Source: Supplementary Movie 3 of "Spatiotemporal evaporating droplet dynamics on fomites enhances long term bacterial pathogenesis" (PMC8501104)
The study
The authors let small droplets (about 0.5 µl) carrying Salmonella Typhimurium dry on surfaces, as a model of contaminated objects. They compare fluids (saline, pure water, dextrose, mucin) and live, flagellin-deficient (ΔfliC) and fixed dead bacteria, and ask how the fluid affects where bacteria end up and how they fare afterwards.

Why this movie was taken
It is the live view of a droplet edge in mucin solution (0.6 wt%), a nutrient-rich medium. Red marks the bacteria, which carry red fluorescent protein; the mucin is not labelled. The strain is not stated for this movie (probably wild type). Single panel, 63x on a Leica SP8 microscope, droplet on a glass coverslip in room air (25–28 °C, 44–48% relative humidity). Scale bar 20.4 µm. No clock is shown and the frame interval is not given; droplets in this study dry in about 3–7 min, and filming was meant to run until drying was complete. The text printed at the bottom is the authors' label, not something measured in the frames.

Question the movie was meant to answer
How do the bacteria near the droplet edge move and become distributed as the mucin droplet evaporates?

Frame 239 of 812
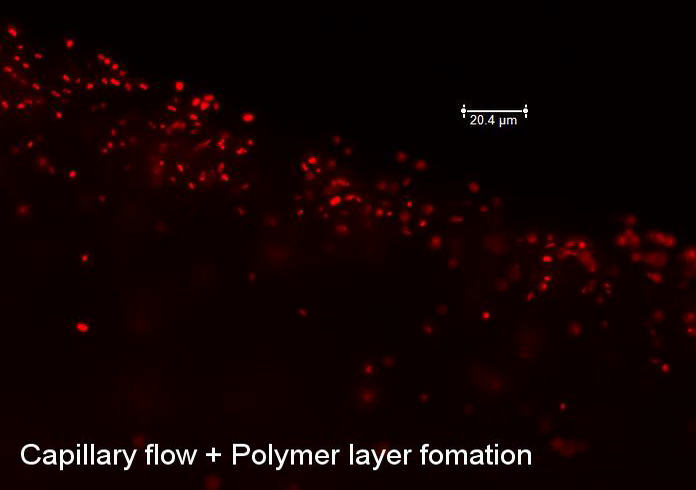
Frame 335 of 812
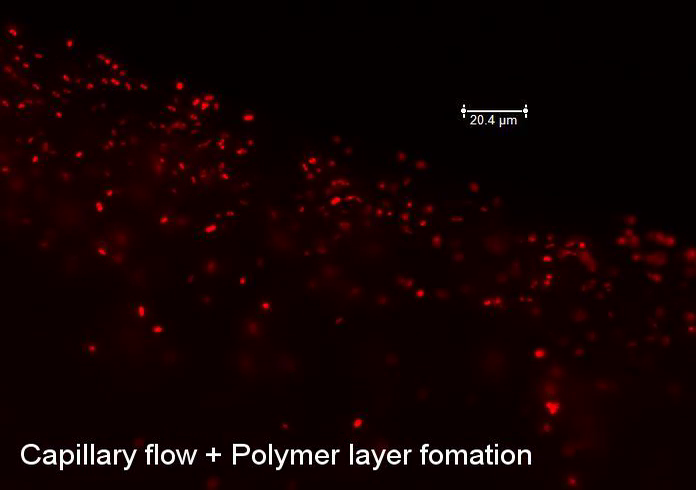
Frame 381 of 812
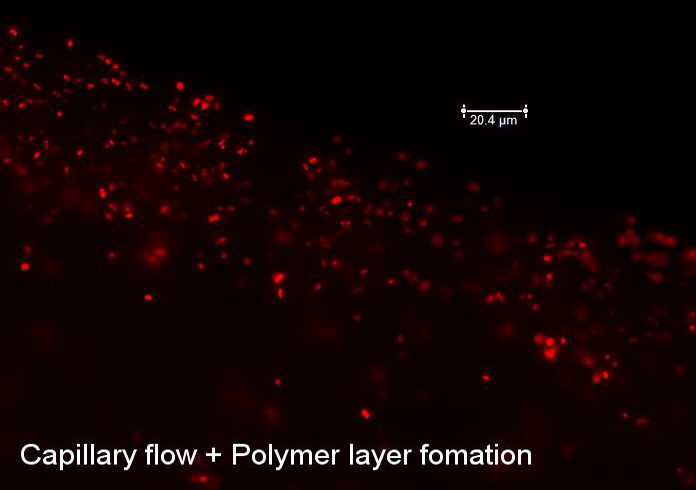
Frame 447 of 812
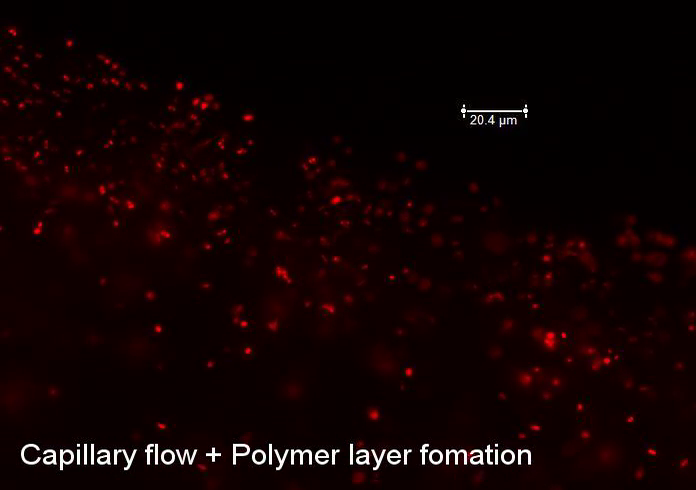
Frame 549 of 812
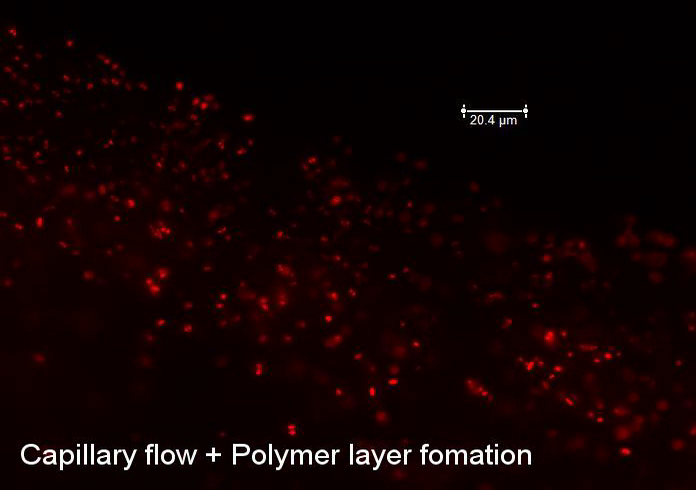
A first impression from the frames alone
Bodies that stall ahead of the slow zone are probably not on the glass, and may be held higher up, at a mucin-rich air-liquid surface. Seen: several deep interior cells never move from frame 1 and start fairly sharp, so they are probably fixed to the glass. By about frames 239-301, stationary spots on both sides of the interior have blurred. One on the far side still lingers as a faint fixed blur to at least about frame 440. In the same period the stalled rod and clump are sharp, at least until about frame 417 and frame 335 respectively. If the blurred spots mark the glass, the focal plane has left it, so the stalled bodies sit at another height. This weakens my earlier reading of glass attachment. Established: proteins and glycoproteins can form films at air-liquid surfaces, and bacteria can adsorb there. Inference: the rod turns but barely advances while neighbours pass, which fits a body held in or under a slow surface film above moving liquid. A slow mid-depth layer or a tilted coverslip are alternatives.

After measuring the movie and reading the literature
Paused bacterium is not shown to be high
In a drying mucin droplet one bacterium pauses ahead of the stiffening edge and later moves on, but the clump named beside it never paused there, and a small change of focus does not show that either was held at the air-liquid surface.

No test here can measure height: the movie has no z-stack, lens aperture or clock. The claim that two bodies stalled at a mucin-rich air-liquid surface is therefore not supported, though not excluded.

The focus change is real. All 5 interior fixed spots measured lose about half or more of their brightness between frames 117 and 141 (seen), well before the stalls. Left-rim cells stay narrow, and two of three keep their brightness to about frame 380. So focus shifted in a tilted way. Sharp moving cells alongside blurred fixed ones suggest the plane entered the liquid (inference).

The stalled bodies are one real and one not. The rod drifts sideways, then holds 69 µm inside the rim for about 60 frames. It then blurs, moves on and settles 45 µm inside. The sharp cell seen later near its old place is a different one. The clump keeps moving with its neighbours and stops only at 42-38 µm, in or at the slow zone. Among 40 tracks beyond 55 µm, 3 arriving cells held for at least 40 frames; only the rod was followed to release.

How high was the rod? Two single fixed spots widen from 2.1-2.3 to about 2.9-4.7 µm, a rough offset of 0.5-3.5 µm. The plotted contact angle suggests liquid some 20 µm deep at that place even late in the plotted range. Some moving bodies are blurrier than the fixed spots, 11 of 27 at frames 281-341, but only 2 of 27 clearly so. Against my reading, the dried mucin edge is only about 2 µm high (Fig 2e), and the gel's thickness during the stall is unknown. Speed against blur does not settle it.

The best account is a brief hold low in the drop, on the glass or in mucin just above it, followed by capture in the advancing edge. The hold and release are seen in one rod; cause and height are untested, and a collision that freed it was not measured. The paper already states capture in sticky mucin, and its mucin figures show no live heights. Initially reversible adhesion is known, as is surface capture in other drops. What remains is a single pause, worth a z-stack with labelled mucin.

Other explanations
1. On the glass, reversibly (~0.45). For: left-rim cells stay in focus; one initially fixed spot vanished. Against: no glass marker beside the rod in frames 281-341. 
2. In concentrated mucin a few µm up, ahead of the front (~0.3). For: two other arriving cells hold at 66-69 µm; the front reaches 50-60 µm by frames 400-480. Against: neighbours at 60-70 µm still move at medians of 0.24-0.49 µm/frame. 
3. At an air-liquid mucin film (~0.15). For: the plane left the glass at several spots; the dried edge is only ~2 µm high; surface capture exists in other drops. Against: probably deeper liquid at that time; the clump moves with its neighbours; the rod is later freed. Mucin surface tension is water-like (71.8±2.8 mN/m), which does not decide it. 
4. Motility, local flow or another cause of the pause (~0.1): sideways drift fits but was not tested. 
The tilted focus change alone explains the blurred spots whichever rival is true. Blur against speed does not decide height: rho 0.17 and -0.03 at frames 300-400; wide against narrow tracks moved 0.61 against 0.44 µm/frame at 281-341 but 0.35 against 0.46 at 241-301.

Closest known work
PMC8501104 (source, opened): same movie; capture in sticky mucin is stated, individual pauses and heights are not in the parts read. PMC5491521 (opened by passages): bacteria first adhere reversibly to a surface, more firmly within minutes; nearest to rival 1, but cocci on glass in a flow chamber, not Salmonella in a drying drop. PMC4835725 (opened by passages): particles caught at the descending surface form a quasi-solid layer; nearest to the first reader's idea, but with particles and heated drops. PMC5428518 (opened by passages): PEG alters flow and deposition. PMC5832737 (search abstract only): labelled mucin in drying respiratory fluid. Left as new: one held-then-freed cell ahead of a mucin edge, with no known cause.

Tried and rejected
Bleaching alone: rejected, left-rim cells keep their light. Sideways stage jump: rejected, <0.5 px. Speed against blur: inconclusive, except rho 0.88 (n=12) in frames 1-100, before the focus change. Blur against the fixed spots: fit checked on synthetic spots of 2-8 µm; only modest support. Release of the rod by a passing body: a faint halo is seen, but measured smoothed light shows no clear arrival (63, 65, 66, 70, 67, 64 at frames 331-347), so a collision is not claimed. Pause counts across media: unvalidated and dominated by final capture, so no claim that pausing is specific to mucin.

